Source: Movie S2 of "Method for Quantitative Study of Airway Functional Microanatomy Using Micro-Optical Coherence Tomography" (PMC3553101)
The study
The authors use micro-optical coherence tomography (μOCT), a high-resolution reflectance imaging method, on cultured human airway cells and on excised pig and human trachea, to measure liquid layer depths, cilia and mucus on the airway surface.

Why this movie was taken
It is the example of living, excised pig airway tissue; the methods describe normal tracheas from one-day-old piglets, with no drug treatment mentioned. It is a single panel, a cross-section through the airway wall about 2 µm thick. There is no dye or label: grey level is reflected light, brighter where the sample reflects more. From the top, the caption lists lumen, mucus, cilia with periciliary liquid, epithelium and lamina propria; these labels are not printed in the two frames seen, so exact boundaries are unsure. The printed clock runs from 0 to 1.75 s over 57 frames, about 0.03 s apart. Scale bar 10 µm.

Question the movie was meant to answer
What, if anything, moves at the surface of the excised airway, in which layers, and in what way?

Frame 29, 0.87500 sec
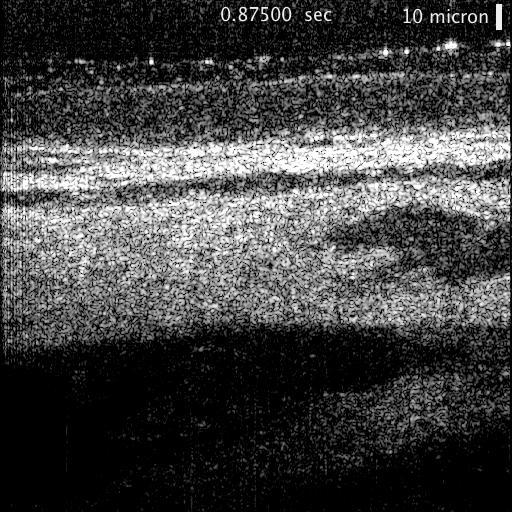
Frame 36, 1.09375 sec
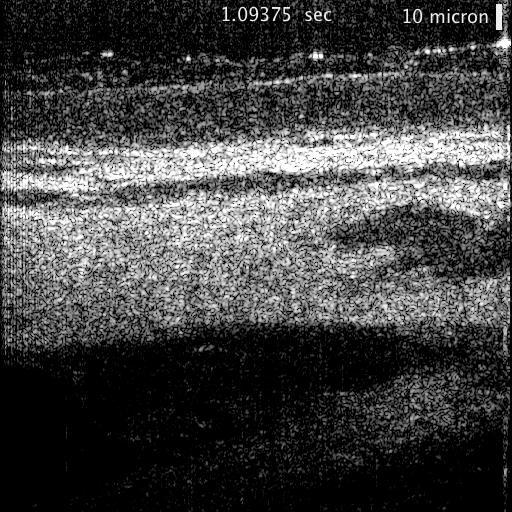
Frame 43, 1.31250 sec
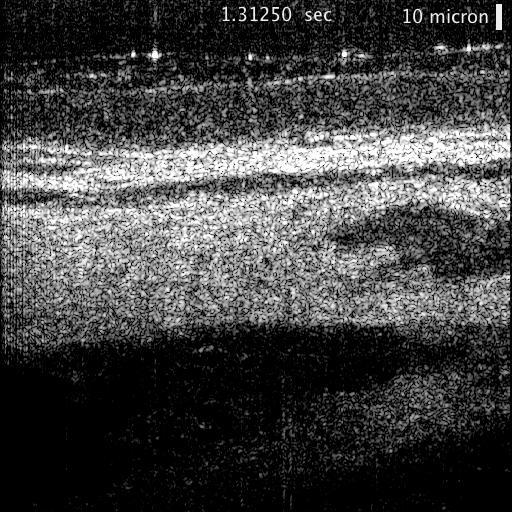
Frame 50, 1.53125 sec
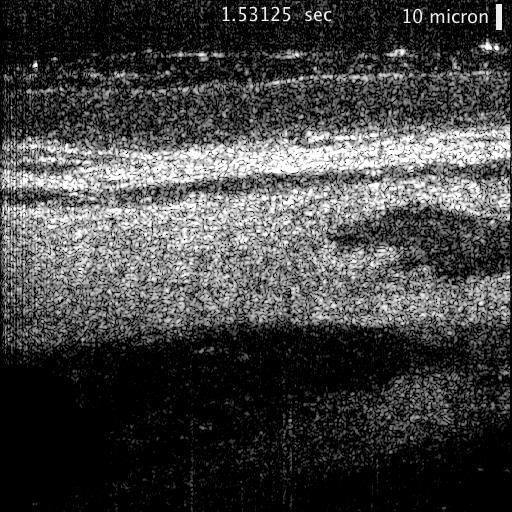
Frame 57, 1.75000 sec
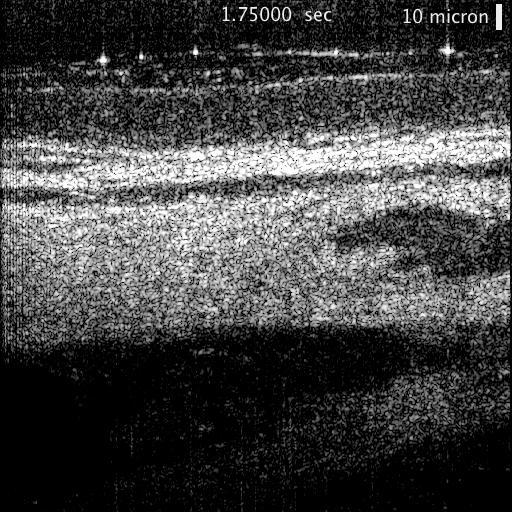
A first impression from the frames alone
The travelling swelling persists far longer than a free watery bump should, so something solid or out of plane probably holds it up. Seen: a stretch about 14 um deep, against roughly 8-10 um around it and about 100 um long, crosses the field at the sheet's pace for about 0.8 s without obvious flattening. Known: surface tension levels bumps on thin liquid films, with rate about (surface tension)(depth^3)(wavenumber^4)/(3 x viscosity). My order-of-magnitude estimate assumes water-like viscosity, a tension of some tens of mN/m, 8 um depth and a wavelength near 200 um. It gives levelling in well under 10 ms, and a curvature pressure of order 100 Pa, which is high for a soft mucus gel to resist. Cilia and an inextensible surface film would slow drainage, but might not do so enough. Inference: this is unlikely to be simply extra periciliary water. It could be a stiff mucus lump, or the flank of a meniscus around an object outside the 2 um section. Curvature in the unseen direction could balance a meniscus, letting it travel unchanged. The summary left gel versus liquid open, and shape persistence is a possible test.

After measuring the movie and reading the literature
A mucus swelling travels with little flattening
In one movie of living pig windpipe, one thicker stretch of surface mucus is carried across the view for about 0.65 seconds with little or no flattening, which free water could not do but ordinary viscous or gel-like mucus above the cilia could.

The first reader saw a thick stretch of surface liquid ride through the pig trachea movie without flattening, and argued that something solid or out of plane must hold it up. This is one event in one movie. Mucus rheology and the space outside the 2 µm section could not be tested.

The observation holds. The air-liquid surface rises about 3 µm as the stretch passes. A second signal confirms it: liquid slows light, so tissue under extra liquid should look deeper. Tissue at two depths sinks under the crest and rises under the thin stretch ahead, with slopes of 0.296 and 0.291 against surface rise (95% 0.25-0.32), near the 0.33 expected. That excludes a tissue bulge. Depths are about 11 µm at the crest and 6-8 µm elsewhere; the reader's 14 µm is an optical depth.

The delay profile changes in amplitude by +0.09 per second (95% -0.16 to +0.38), at most about 10% loss in 0.65 s, and its width shows no trend. Injected decays were recovered. Some measurements go the other way: the noisier surface trace hints at a fall of perhaps 20% with thickening ahead, peak delay dips in the last frames, and the crest may lag the sheet by up to about 20%. Uneven starting thickness biases these, so slight spreading or slip is not excluded.

The interpretation is half right. With assumed tension of 30 mN/m and a 228 µm wavelength, free water would level in about a millisecond and 3 µm of water above the cilia in 6-26 ms. A watery bump is excluded under either loss estimate. But a solid or hidden object does not follow. The upper 5-6 µm moves as a plug over a ciliary zone that does not. A 3 µm layer there needs about 0.1-1 Pa s, within published values for airway secretions, though those I read were diseased. The ciliary brush helps if its permeability, which I estimated, is low enough. Ordinary mucus suffices.

A strand beside the section remains possible: piglet bundles are thick enough, but are reported to move far slower.

Lateral scale enters as the fourth power. Isotropic pixels give about 80 µm/s, near the paper's 88.9; a 0.5 mm scan would weaken the limit about 40-fold.

The paper reports average depths and not the swelling. No other movie repeats it, and none tests it fairly. That mucus keeps its shape is expected. The nearest opened work levels oil wrinkles; what is left as new is reading mucus resistance from one natural swelling.

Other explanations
1. Free watery bump: 0.3-26 ms levelling predicted, little or no loss in 0.65 s. Below 5%.
2. Out-of-plane object or strand with a co-moving meniscus: NOT TESTED, one 2 µm section. For: piglet gland bundles are about 25-27 µm thick; a crest slightly slower than the sheet, if real, would also fit. Against: reported bundles move about 2-6 µm/s, this stretch about 65-80 µm/s; speckle inside the section moves as a plug. About 20%.
3. Stiff lump inside the section: a special case of the best explanation; no bright dense body seen and only about 10 Pa stiffness needed.
4. Tissue bulge, drift or tracing artefact: tissue shifts the opposite way, by nearly the refractive ratio, equally at two depths, and travels. Below 3%.
5. Local liquid input: a source fixed in tissue would not travel with the sheet. Below 3%.
6. Surfactant skin alone: slows levelling only 4-fold, about 1.4 ms for 8 µm of water. Insufficient alone.

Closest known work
Nearest: PMC8704472 (opened in passages): micrometre wrinkles on a thin liquid film, static profile by OCT and decay by diffraction, following viscous-capillary levelling theory. Same physics; engineered oil film, not mucus.
PMC6894196 (opened in passages): review of airway liquid rheology. Gives viscosities that can account for persistence; no shape test, and says in situ measurement remains hard.
PMC5596833 (opened in passages): piglet tracheal mucus bundles about 27 µm thick on about 10 µm of liquid. Same tissue and uneven moving mucus; seen from above, slower.
PMC8620232 (opened in passages): mucus threads and bundles, bundles 2-3 times thicker than the liquid; no surface profile or levelling.
PMC11444503 (search result only, not opened): µOCT of ferret and human airway depth and transport.
Left as new: reading mucus resistance from one natural travelling swelling, via its refractive delay on tissue below.

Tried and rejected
Single-frame surface tracing failed and noise-scaled thresholds left gaps. A fixed threshold on co-moving averages worked but is noisy to about 1 µm, so decay was measured on tissue delay; its hint of spreading is reported as counter-evidence. A nonlinear film simulation gave 10%-loss times dominated by small-scale roughness; those times and the large viscosity multiples were dropped for the linear estimates. It also had the brush halving the crest in 0.4-1.2 s, faster than the linear 0.8-2.5 s time constants, so the brush without glycocalyx-like resistance would not be enough. An exhaustive line search for particle speeds gave 4.7-8.5 px/frame including false alignments; not used.

